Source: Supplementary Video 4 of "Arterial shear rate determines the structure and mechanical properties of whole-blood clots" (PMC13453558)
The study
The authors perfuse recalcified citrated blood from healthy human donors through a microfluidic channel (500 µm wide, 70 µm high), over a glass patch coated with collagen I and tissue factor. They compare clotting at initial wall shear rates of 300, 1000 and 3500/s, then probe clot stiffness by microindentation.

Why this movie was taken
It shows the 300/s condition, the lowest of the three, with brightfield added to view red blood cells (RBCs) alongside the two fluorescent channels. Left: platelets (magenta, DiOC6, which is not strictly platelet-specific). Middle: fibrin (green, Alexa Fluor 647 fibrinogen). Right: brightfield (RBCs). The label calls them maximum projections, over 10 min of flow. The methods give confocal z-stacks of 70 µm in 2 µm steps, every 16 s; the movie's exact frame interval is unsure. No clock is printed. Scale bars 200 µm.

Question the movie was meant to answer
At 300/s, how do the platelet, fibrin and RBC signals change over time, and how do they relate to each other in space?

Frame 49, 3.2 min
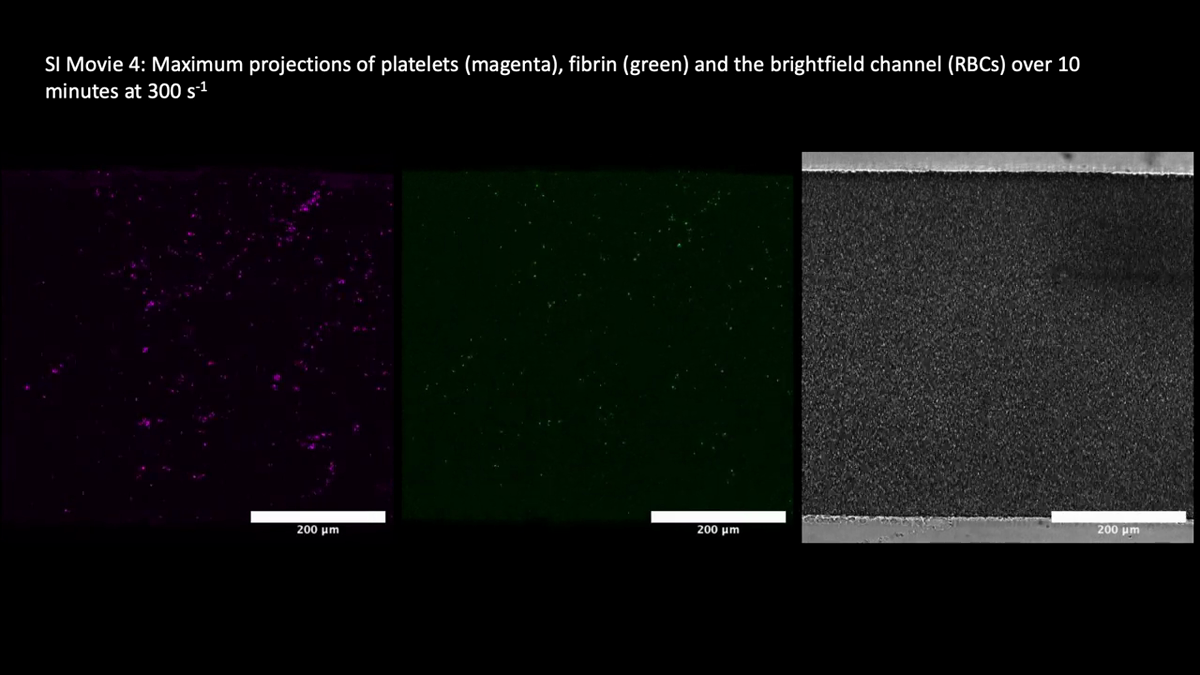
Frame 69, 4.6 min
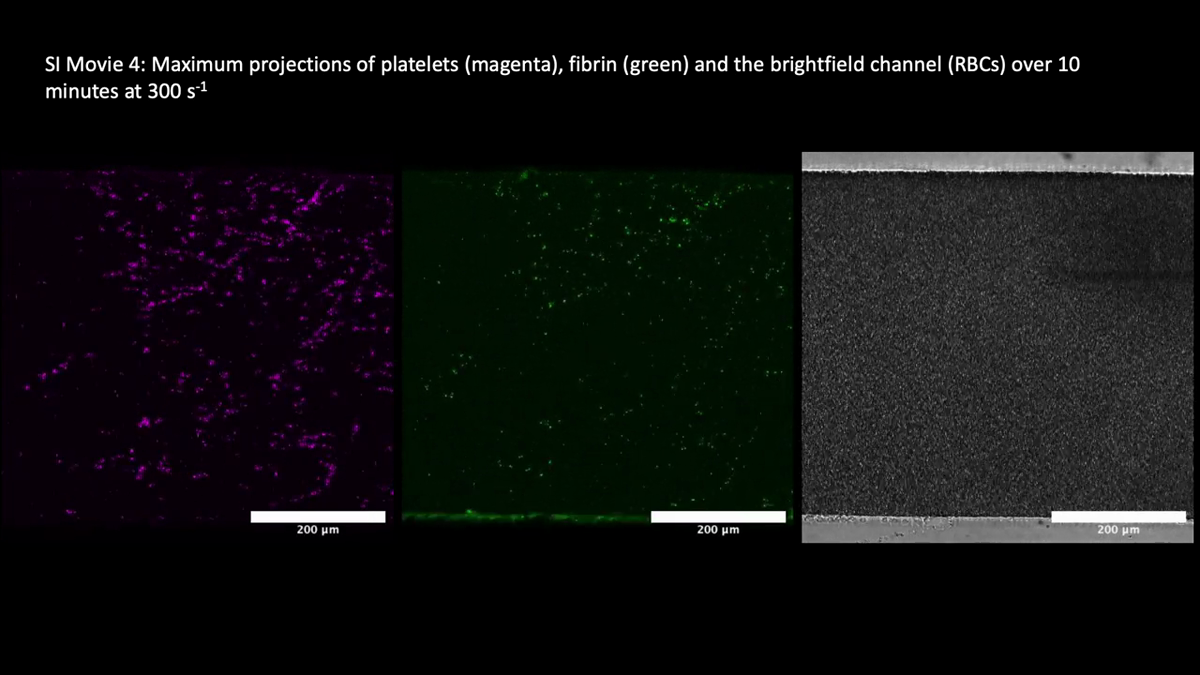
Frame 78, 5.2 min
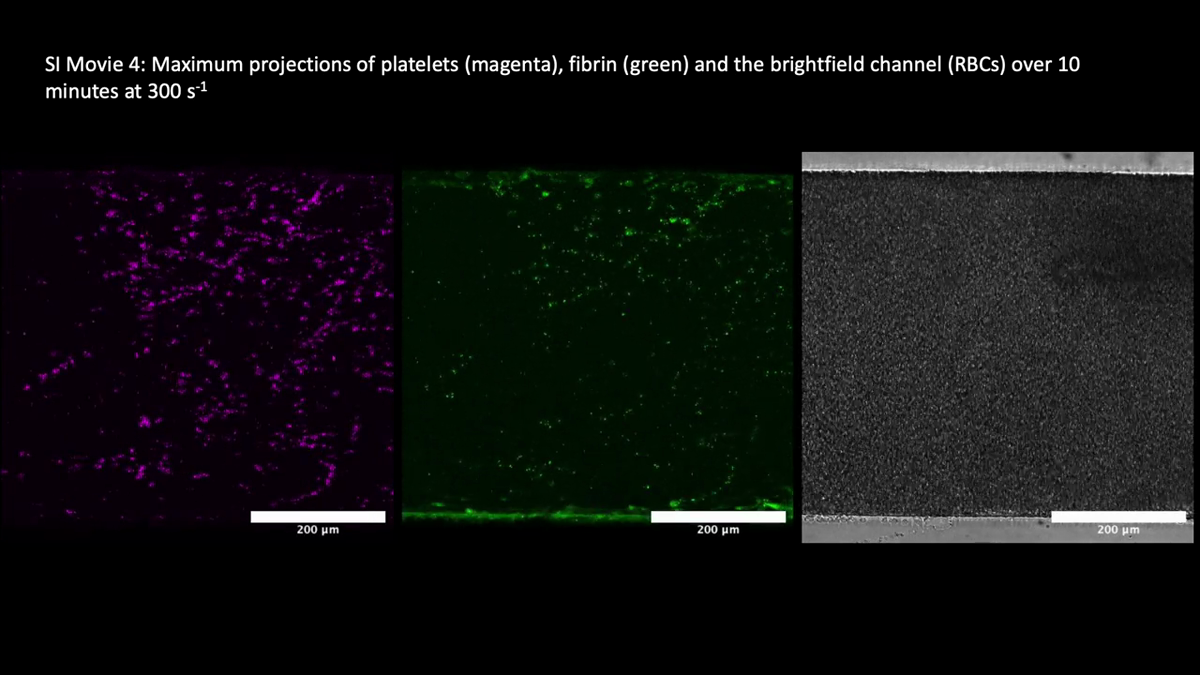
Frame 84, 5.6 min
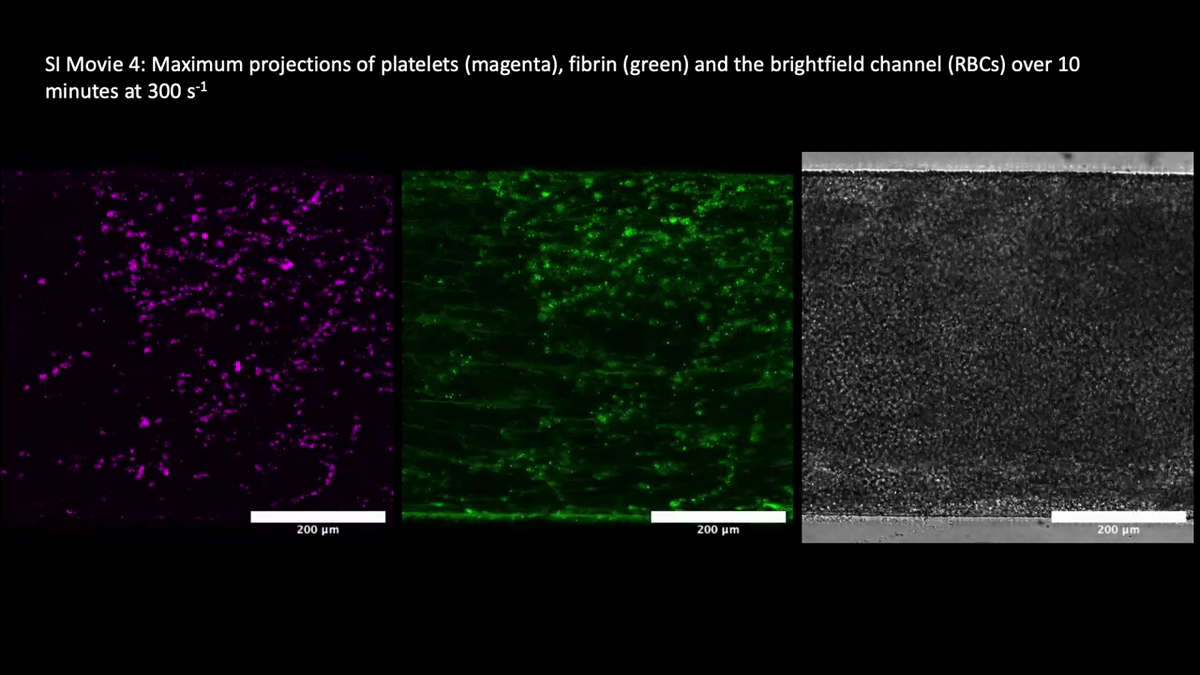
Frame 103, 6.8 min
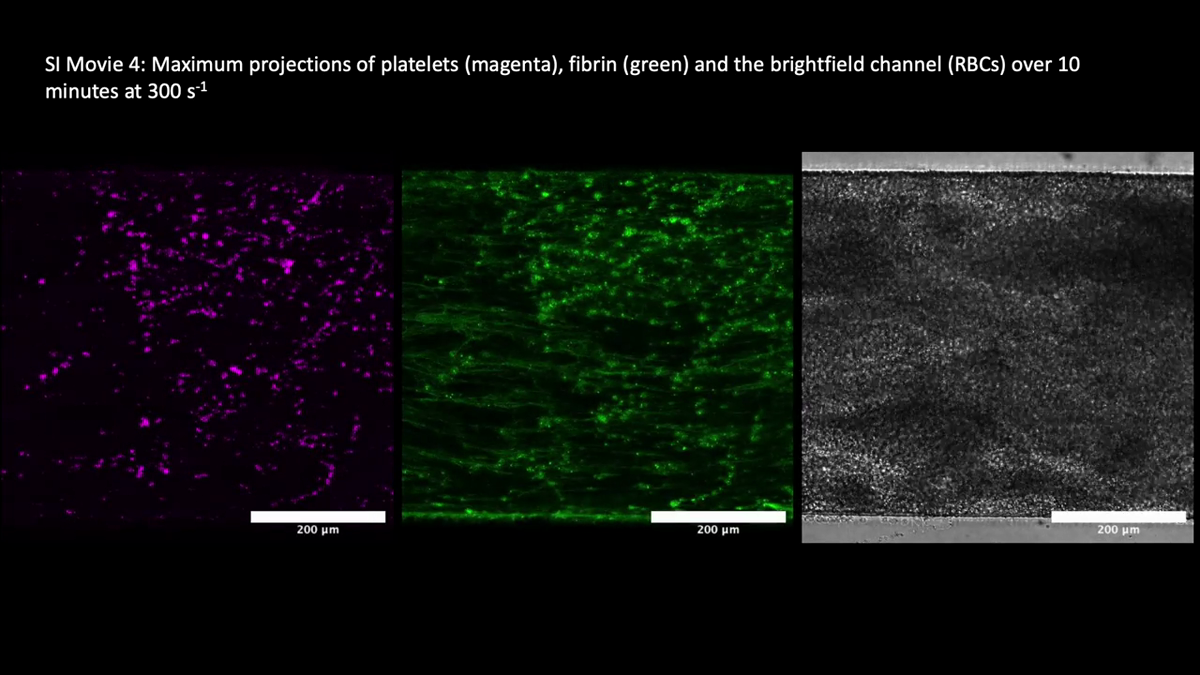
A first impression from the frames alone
Blood appears to slow across the whole channel before fibrin fills it. Seen: the RBC grain is fine and drawn out across the channel until about 5.2 min, then coarse and nearly round everywhere at about 5.4 min. Fibrin is then still limited to wall lines and platelet aggregates, and long mid-channel fibres appear only in the next stack (5.6 min). At the slow-down one labelled cell or cluster leaves a row of repeated images along the channel, as a slow object would across focal planes. Inference: flow fell sharply before the visible fibrin burst, so loss of washout may help trigger the burst rather than only follow it. The cause may lie outside the field (a downstream clot) or in the pump. The nominal 300/s would then describe only the platelet phase.

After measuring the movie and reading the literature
Blood nearly stalls before fibrin crosses mid-channel
In the one low-flow movie available, blood slows abruptly across the whole view, about one imaging cycle before fibrin fills mid-channel but after it has begun at the walls; the cause is untested, though this type of two-arm chip is known to lose flow in its clotting arm.

What cannot be tested comes first. There is no pump or outlet record, no raw plane and no second 300/s brightfield run, so the cause of the slowing and its effect on fibrin stay open. At 1000/s the order is reversed.

What is seen is clear in this one run. Each image is a z-stack held for about five movie frames. Between stacks 74 and 79 the red-cell grain turns coarse: 2 of 53 tiles before, 52 of 53 after. The early grain is narrow along the flow, not drawn out as the first reader wrote. In the same stack one labelled object appears seven times at even steps of about 80 um. With the published plane timing that is 90-180 um/s, against about 3500 um/s expected. None of 15 other stacks shows a comparable row. The blood was slow rather than stopped: patterns do not match between stacks 79 and 84, then lock from the walls inward.

The order with fibrin is mixed. Coarse grain precedes fibrin in 42 tiles, coincides in 8 and follows in 3; some tiles never fill, leaving about 35 of 46. But fibrin was already on the walls by stacks 69-74 and rose sharply inside stack 79. Slowing therefore precedes the mid-channel burst, not the start of coagulation.

The other movies do not repeat this. At 1000/s coarsening comes first in 0 of 53 tiles and after fibrin in 51. At 3500/s aggregates dominate the grain and the counts are mixed, 11, 20 and 22. Prior slowing is thus not needed for fibrin in this chip.

The likeliest cause is inferred, not shown. The pump feeds two arms and only one is coated, so extra resistance would send blood through the other. Berry et al. measured flow falling to cessation in the coated arm of the parent design and described a feed-forward blockage, including at the outlet. A pump or tubing fault remains possible, and the little clot visible at stack 79 means any blockage lies mostly out of view.

The source paper does not report it. Its figures give coverage, height and a scheme with steady flow, and its model caption predicts rising shear. New here is only the timing in one run. It is a caution that the nominal shear rate may not hold throughout, and a new case of a known device behaviour.

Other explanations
1) Scan or display change (~4%): could alter grain, but would not give one object seven evenly spaced copies, and static aggregates stay unchanged. No acquisition log to exclude it.
2) One slow object near the wall with bulk flow unchanged (~3%): explains the ghost row alone, not 52 of 53 tiles changing.
3) Pump stall, bubble or tubing fault unrelated to clotting (~25%): fits the abruptness; flow did not recover, and fibrin was already rising. Not excluded.
4) Local fibrin gel stopping the blood, fibrin strictly first (~10%): supported by wall fibrin at 69-74 and by movie 5; against, coarsening precedes fibrin in 42 of 53 tiles here (about 35 of 46 fully scored) and the blood still moves at 79-84.
5) Slowing real, but fibrin timing independent of it (~50%): the paper reports 6-8 min onset at all shear rates, and movie 5 needs no prior slowing.

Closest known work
Nearest: PMC8547327 (Berry 2021, opened in passages). Same: two-arm pressure-relief chip, collagen/TF in one arm, recalcified blood; flow in the coated arm falls to cessation; reduced flow is said to promote more coagulation in a feed-forward way, including off-site at the outlet. Differs: 1000/s, efflux weighed, two-minute stacks. Left as new: only the within-field timing in one 300/s run, slowing about one stack before mid-channel fibrin; not seen in the passages read. PMC13597280 (commentary on this paper, opened): says one arm can occlude while the other flows; no slow-down noted. PMC6748893 (opened in part): clot resistance and local velocity at low occlusion; nothing on this order in passages read. PMC7368055 (opened in part): microspot fibrin; nothing on flow loss in passages read.

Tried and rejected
Grain drawn out along flow: rejected, narrow along flow. Gradual slowing: only a small rise at stack 74, then a step. Complete arrest at 79: rejected. Ghost rows in 15 other main stacks and 16 of movie 5: none comparable; movie 6 unsuitable because whole aggregates move (periodicity up to 0.27 at the shortest lag tested). Same order at 1000/s: came out reversed. Velocity from grain shape not attempted, since projection and scan axis are uncertain. Earlier scripts failed on memory and an indexing error; redone in checks. SI Figure 7 image unavailable.

